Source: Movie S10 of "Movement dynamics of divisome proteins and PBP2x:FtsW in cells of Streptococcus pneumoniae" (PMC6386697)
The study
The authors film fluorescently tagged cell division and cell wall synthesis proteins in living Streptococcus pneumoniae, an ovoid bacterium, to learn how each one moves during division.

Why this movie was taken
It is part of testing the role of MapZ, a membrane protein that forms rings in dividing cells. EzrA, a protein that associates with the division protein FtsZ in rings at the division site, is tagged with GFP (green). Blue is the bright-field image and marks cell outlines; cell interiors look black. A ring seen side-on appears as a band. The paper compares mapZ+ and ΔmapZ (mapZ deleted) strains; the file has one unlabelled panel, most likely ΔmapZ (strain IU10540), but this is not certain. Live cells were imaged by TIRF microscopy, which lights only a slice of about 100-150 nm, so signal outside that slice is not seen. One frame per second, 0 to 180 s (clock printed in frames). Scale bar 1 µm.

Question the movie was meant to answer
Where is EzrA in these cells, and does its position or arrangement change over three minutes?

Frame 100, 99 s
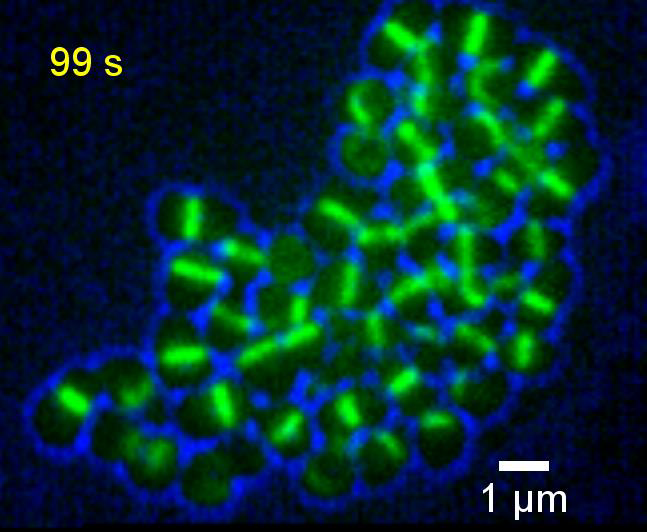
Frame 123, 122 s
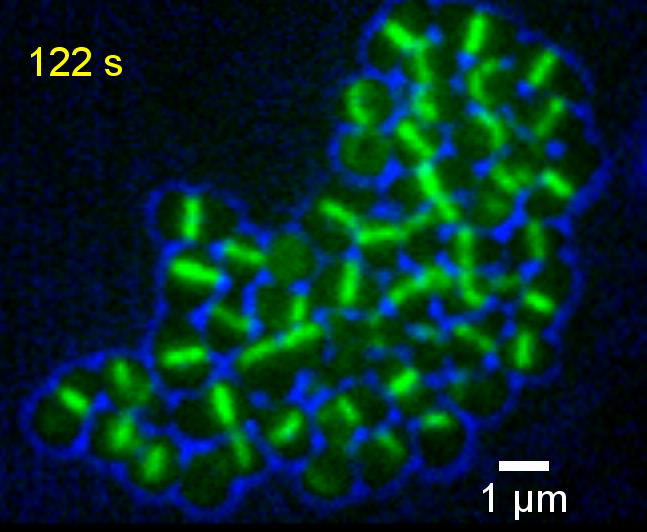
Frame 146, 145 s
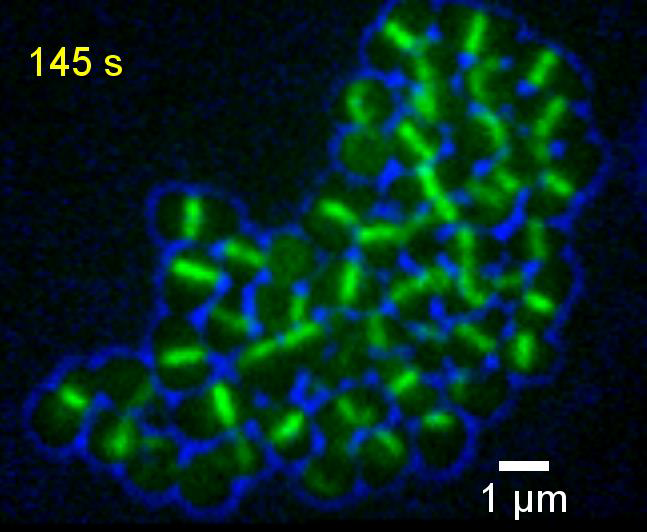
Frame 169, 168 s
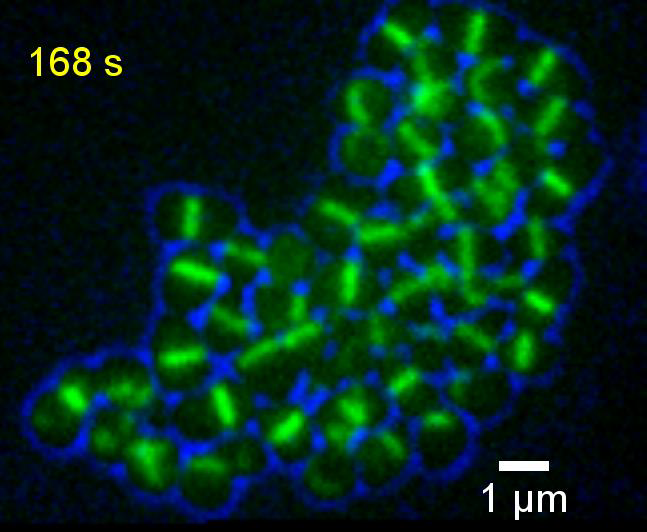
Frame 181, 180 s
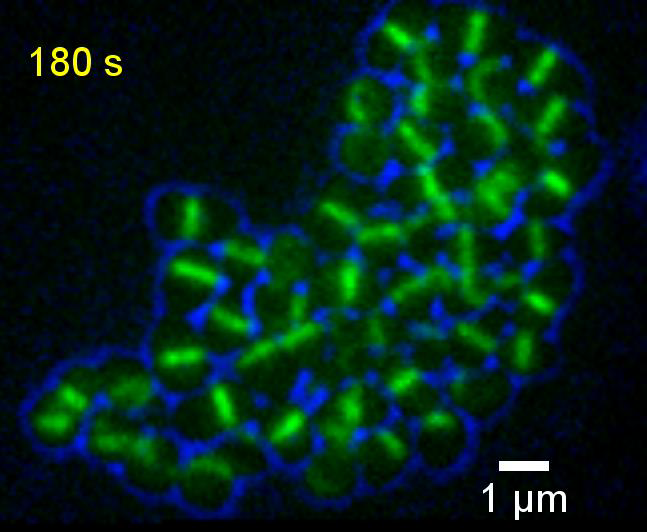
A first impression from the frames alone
A second EzrA band forms in a cell that already has a ring. Seen: the end cell has one stable band for most of the movie. A speck appears on its far side at about 168 s and by 180 s is a short band, while the original stays. The notes put it about 0.6 µm from the ring, growing from one end at about 40 nm/s, with no net loss from the ring. Inference: this may be the first nucleation of a daughter-equator ring, with EzrA coming from an unseen pool rather than the visible part of the old ring. If the strain is ΔmapZ, the site was reached without MapZ guidance.

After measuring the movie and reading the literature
New EzrA band sweeps across a dividing cell
In one pneumococcus lacking the guide protein MapZ, a fresh streak of the division protein EzrA appears about 0.6 µm from the existing ring in the last 20 seconds and advances across the cell middle, which fits the streaming the authors made this movie to show; the movie ends too soon to know whether a ring follows.

What could not be tested comes first: whether this band lasts, where its EzrA came from, and whether FtsZ is in it. This is one event in one cell, cut off by the end of the movie, with no second ΔmapZ EzrA movie to check.

The band itself is real. One ring sits on the upper-right side of a rounded end compartment; the rest stays dim for about 160 s. A faint spot then appears at the far left edge, slightly earlier than first reported, and extends rightward into a band near the compartment middle. Signal triples, from 27-30 to 90 grey levels, while other rings stay level or fall slightly and the image hardly moves. The front advances at 42-45 nm/s and the peak at 27 nm/s. The band ends 0.61 µm from the ring and tilted about 30 degrees from it.

The old ring persists, but it first brightens from 103 to 147 thousand grey levels, then returns to 105 as the band grows. So 'no net loss' depends on the baseline, and clipping limits the measurement.

The likeliest reading is streaming of EzrA into a daughter without MapZ. The supplement settles the strain: ΔmapZ, in a movie titled 'Aberrant streaming of EzrA-GFP in the absence of MapZ'. The text and Fig. 6B describe sudden, often tilted streaks. In mapZ+ cells Fig. S16 shows rings moving out over minutes. A later paper says streaming places rings near the equators of most ΔmapZ daughters.

Several measurements do not help this reading. Speed is the same with and without MapZ. A corrected detector found 14 brief events here, 1 in the mapZ+ EzrA movie and 0 in a small FtsZ movie, but 24 and 35 in mapZ+ FtsZ and FtsA movies. Brief events are therefore not a mark of ΔmapZ, and ordinary treadmilling in a sparse ring stays open. My earlier count of 23 was wrong, because it included clock digits.

A first daughter-equator ring is possible but less likely than a passing streak. The band is above half maximum for 9 s; the 8 complete events lasted 11-54 s, median 20.5 s, although two nearby sites did become mostly bright.

The spot starts at the far edge, with a dim gap to the ring. That differs from the plotted example, but TIRF sees only a thin slice, so a hidden route is enough. The finding is an instance of the authors' own result.

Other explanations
1) Ordinary treadmilling filament in a sparse early equatorial ring, about 15%: for, same speed, central position, and brief events in mapZ+ movies; against, nothing detectable at the site for 160 s. 2) De novo nucleation from an unseen pool, about 8%: for, dim gap; against, directional front, and TIRF hides other routes. 3) Overlapping separate cell or optical artefact, about 2%: one blue outline encloses it, drift at most 0.4 px, other rings steady or slightly falling. Separate question, whether it becomes a lasting ring: about 30%. It is above half maximum for only 9 s before the end. All 8 complete merged events in this field faded, lasting 11-54 s, median 20.5 s (ending is part of how they are defined). In the earlier list, 8 of the 9 real (non-clock) sites with a later reading held no more than about half of the peak excess 20-60 s afterwards. Two sites in the same arm, (125,438) and (147,460), went from low to mostly bright late in the movie, so some may establish.

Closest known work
PMC6386697 (opened): same movie, strain and phenomenon; differs in that the plotted example leaves the visible ring, while here the first spot is at the far cell edge with a dim gap. PMC8687745 (opened): in ΔmapZ, EzrA streams from septa to equators and other positions in daughters, with FtsZ, and this places Z-rings near the equators of most daughters; so reaching the site without MapZ is known. Li et al. 2018 on S. mutans (not opened, known only as cited): FtsZ streaming in about 7% of dividing cells. PMC4931243, PMC7055233: abstracts only, MapZ as beacon. Left as new: only the far-edge onset in this 1 cell.

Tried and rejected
Drift, focus, clipping and field-wide brightness as causes. Detector errors: a check controls were invalid (raised grey background in sm06, bleaching in sm04); the 23 events of a check included 3 from the clock digits and at least one double count, so that count and its 14 durations are withdrawn. A check masks the clock and merges repeats: 14 events, 8 complete. Automatic onset-to-ring path test failed on the target: it picked the brightening edge of the old ring as onset, so no count of detached onsets is given. Straight lines from ring to onset show no bridge before about frame 166. The detector cannot separate streaming from nascent-ring flicker.

